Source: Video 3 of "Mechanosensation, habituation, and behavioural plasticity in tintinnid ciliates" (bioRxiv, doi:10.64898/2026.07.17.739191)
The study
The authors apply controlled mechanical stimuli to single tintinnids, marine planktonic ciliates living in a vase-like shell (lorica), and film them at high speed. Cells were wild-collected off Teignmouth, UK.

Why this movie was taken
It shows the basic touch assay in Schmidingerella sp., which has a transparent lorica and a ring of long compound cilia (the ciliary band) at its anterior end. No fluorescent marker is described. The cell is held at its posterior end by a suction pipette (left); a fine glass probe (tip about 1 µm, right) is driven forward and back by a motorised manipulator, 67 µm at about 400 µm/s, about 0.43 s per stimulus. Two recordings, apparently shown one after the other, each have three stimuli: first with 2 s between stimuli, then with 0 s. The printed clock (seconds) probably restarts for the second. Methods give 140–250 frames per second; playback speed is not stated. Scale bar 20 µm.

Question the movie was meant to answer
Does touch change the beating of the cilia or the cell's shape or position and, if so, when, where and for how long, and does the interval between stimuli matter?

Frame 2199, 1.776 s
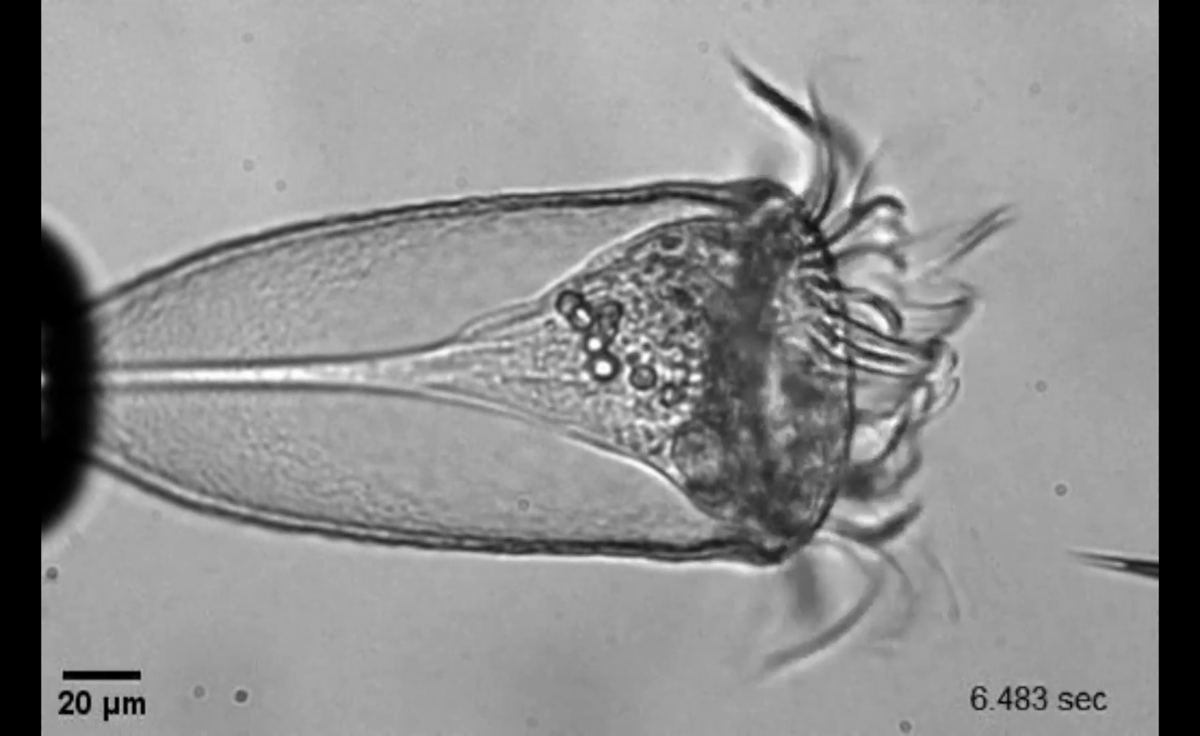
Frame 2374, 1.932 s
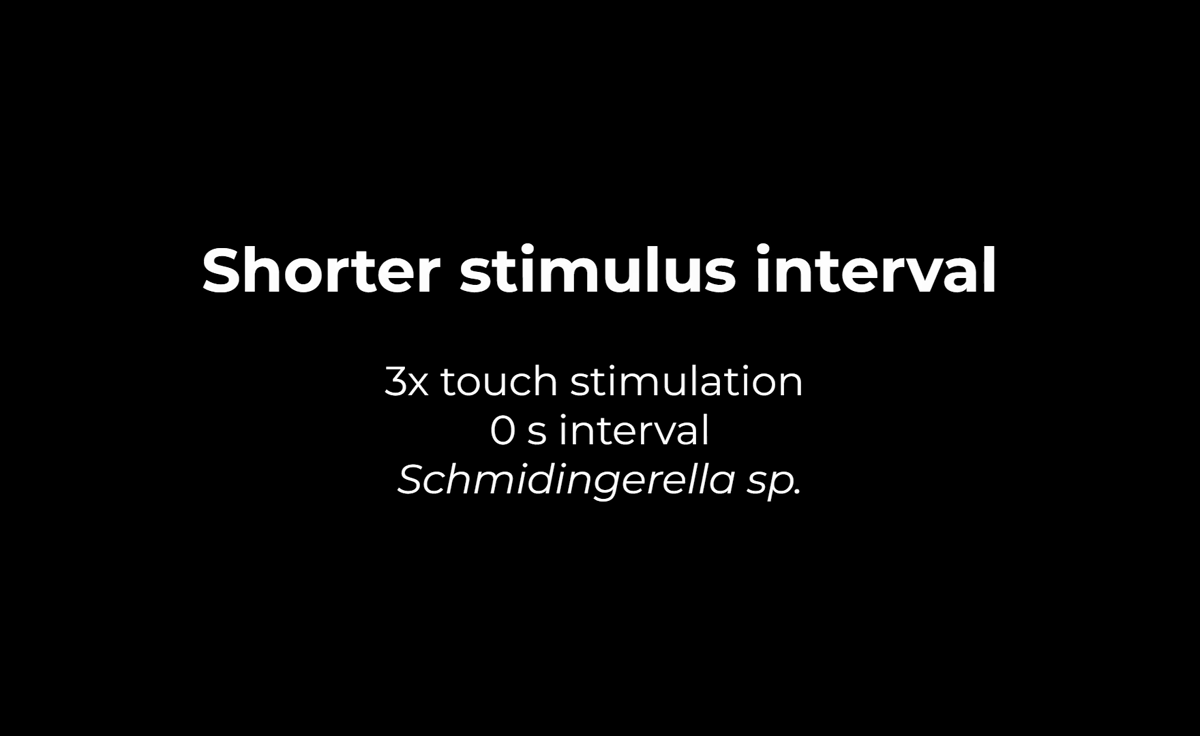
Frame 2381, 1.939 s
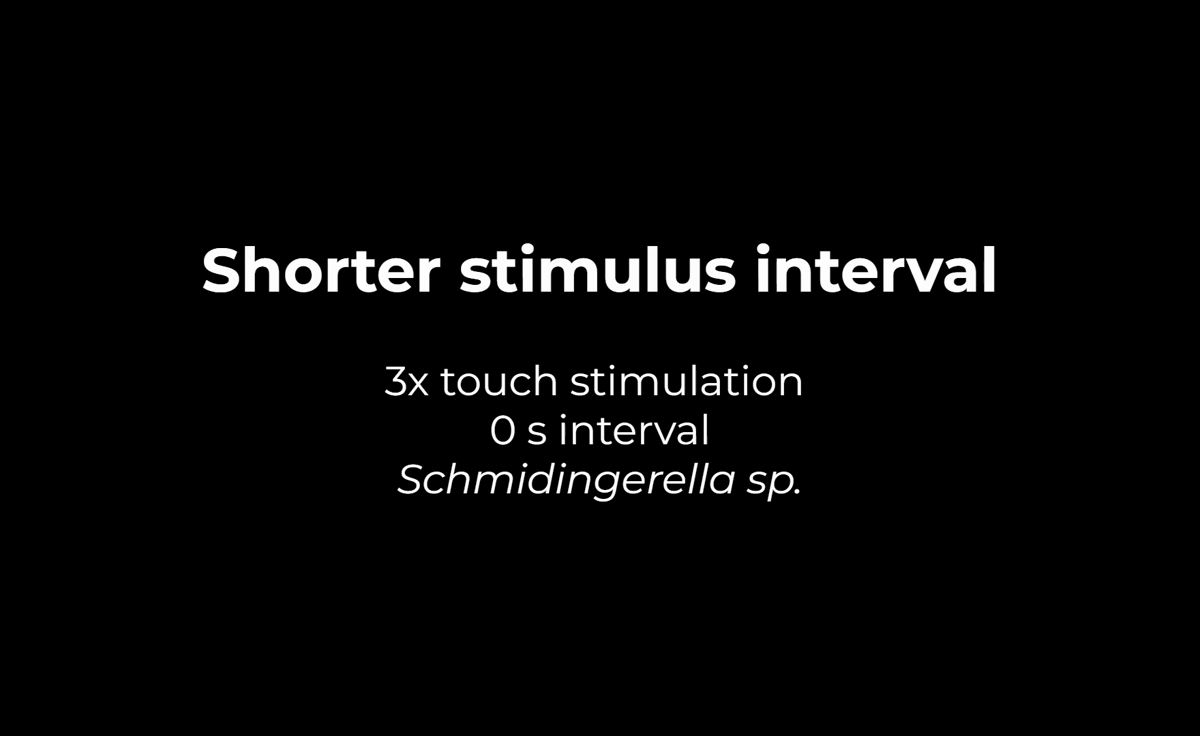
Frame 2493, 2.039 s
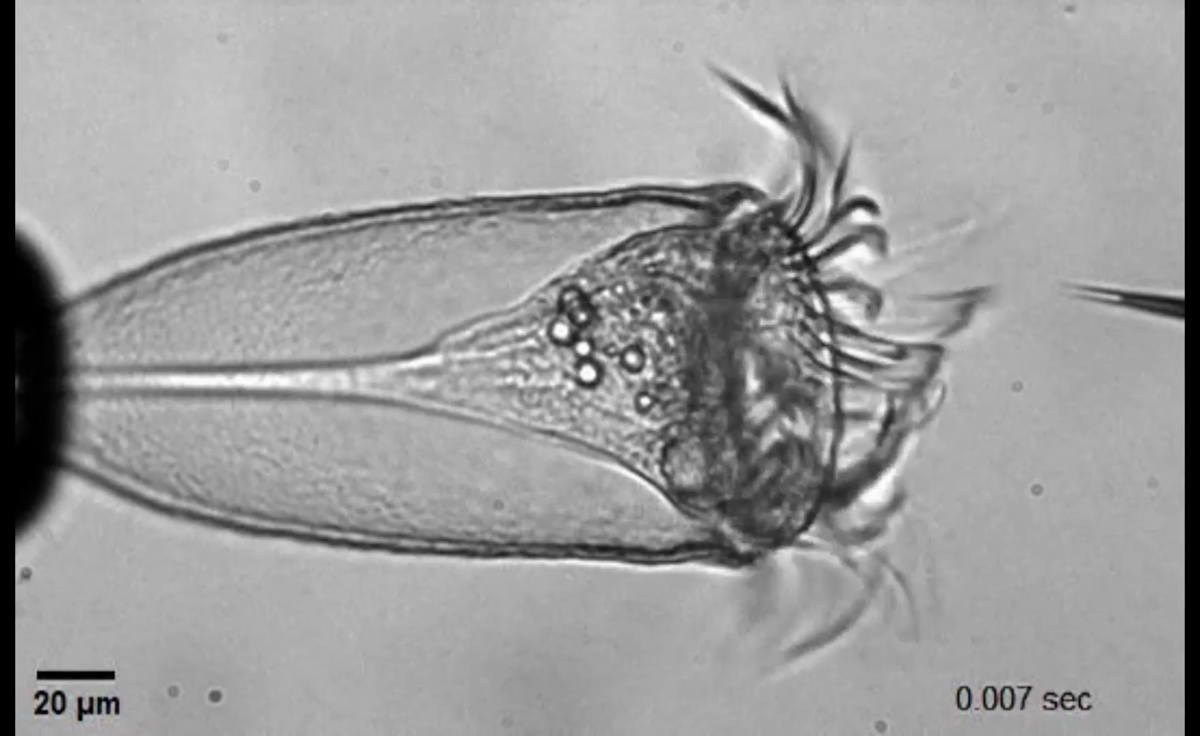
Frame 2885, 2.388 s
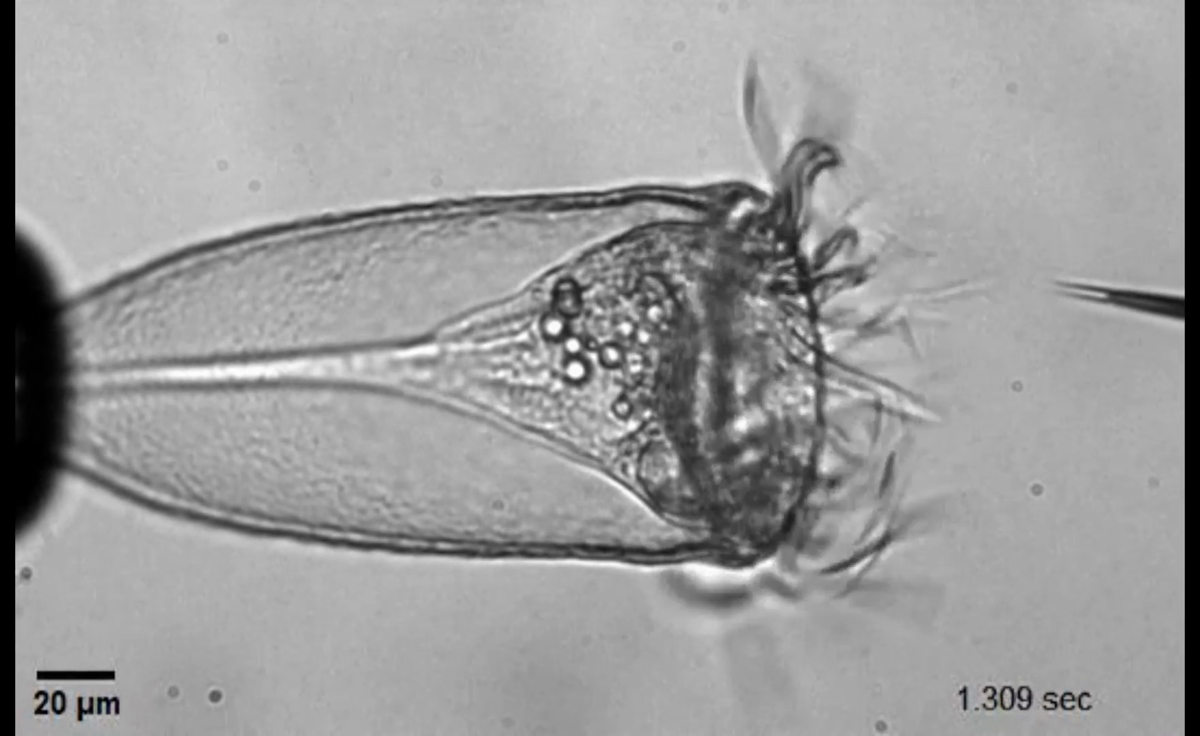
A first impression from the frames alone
Full ring-wide reversal without a touch. Seen: at 0.184 and 0.460 s the probe is parked clear of the cell, yet the membranelles straighten forward, the collar gap opens and the body sits slightly back, before the first programmed touch. Inference: the reversal programme can fire without contact, as a spontaneous depolarisation would do in an excitable ciliate, or the cell was sensitised by earlier handling. Spontaneous avoiding reactions are known in Paramecium, so the idea is not new for ciliates. It matters here because it is an internal control showing that body shift and gap do not need the probe.

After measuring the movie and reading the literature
Untouched ciliate flips its cilia unprompted
In one event in one held tintinnid, the visible ring of cilia left normal beating and the body shifted back about 2 µm roughly a third of a second before the glass probe moved; the source paper already describes such spontaneous reversals and appears to plot this recording.

What could not be tested comes first. There is no long recording of this cell unstimulated, nothing before the file starts, no voltage or calcium, and the decoded sampling is too coarse for beat frequency before touch. The cause is therefore inferred. The finding is one event, in one of two recordings, in one cell.

Tintinnids swim with a ring of compound cilia and now and then reverse the beat to back away. The question was whether this held Schmidingerella changed its beating before any prod.

It did. Beating is normal for the first 0.16 s. Between 0.163 and 0.184 s the membranelles swing forward round the visible ring and the collar gap opens. The probe tip is fixed until 0.522 s. The body moves back about 2.3 µm while pipette and shell stay within about 0.1 px at onset. No particle is seen arriving in four frames checked. Probe motion, drift and a shifting holder are excluded for this event; a flow pulse, a fast vibration or an unseen particle is not.

Whether it was 'full' is unsettled. Collar and body reach about half of the touched state and partly relax before the probe arrives, and the cilia look straight before touch but curled during it. Yet the stalk bows as far as under touch, and the matching row in the paper is already marked reversed.

The best explanation is a spontaneous reversal. Against it, the usual rise in beat frequency was not found, though my method was weak there.

This is not new. The preprint says reversals occur spontaneously and gives their duration, and Videos S1 and S2 each show one. Its habituation figure marks reversals before stimulation in 2 of 6 and 2 of 5 cells. Fig. S3B appears to plot this recording: one Schmidingerella row turns reversed at about 0.2 s and recovers at about 2.1 s; 2 of 11 rows clearly start before the probe. The match is by timing only. Spontaneous and graded avoiding reactions are established in Paramecium. Fig. 1's panels, Fig. S2 and Fig. S5 were not viewed.

Two modest points remain. In this event, body setback and gap occurred without contact. And the Schmidingerella mean in Fig. 3B dips before the first stimulus, lower by eye than the 11 rows suggest; only the authors' data can settle that.

A graded, intermediate ciliary state is the most novel reading left open, with mixed evidence. Full-rate recordings of many spontaneous reversals would test it: a single stereotyped form would refute it.

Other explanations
1. Mechanical artefact at acquisition start (shutter, manipulator power-up, suction step), about 0.1. For: one script runs acquisition and stimulation and onset is early. Against: pipette, lorica and tip static at onset; no such early shift in S3's first recording or S4's second; 2 of 11 Schmidingerella rows in Fig. S3B clearly reverse before the probe, at different times, about 0.2 and 0.4 s. A flow pulse, or vibration faster than the 20 ms sampling, is not excluded.
2. Contact with prey or a particle, about 0.05. Nothing visible in the four frames checked; an out-of-focus or very small particle is not excluded.
3. Sensitisation by earlier handling: untestable here, overlaps with the best explanation. Few withheld-stimulus boxes are marked reversed, which gives no support for a strong after-effect.
4. Clock or splice artefact, <0.02: the printed clock rises smoothly and probe motion is continuous.

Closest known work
Nearest: source preprint 10.64898/2026.07.17.739191 (opened). Same genus and preparation, spontaneous reversals in held cells. What is left: only that this single event is visible with body setback and collar gap before the probe moves, and may differ in form from the touch response.
PMC9946239, Paramecium 'swimming neuron' (opened): spontaneous avoiding reactions (n = 1138; about 0.2 Hz) and reversal duration graded with current pulse. Same: unprompted and graded reversal in a ciliate. Differs: Paramecium, no lorica or membranelle ring.
PMC4588038 (title and opening only): ion-channel control of beat frequency and waveform in Paramecium.
PMC7384128 (title and opening only): Schmidingerella oral ultrastructure.
The preprint's ref. 52 on tintinnid electrophysiology was not opened.

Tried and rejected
Tests the claim needs and could not be run: long recordings of unstimulated held cells, footage before the file starts, beat frequency at full camera rate, voltage or calcium. Tests run: drift, holder movement and early probe motion, rejected by registration and tip tracking; particle approach, none in four frames. Not used: upper-ring index (sd 0.34 in normal beating); stalk registration in x, which jumps. The frequency method recovers 47 Hz under touch and 36 then 43 Hz in S1, but not late normal beating in the lower ring of S3, so its blank before touch is not evidence of absence.

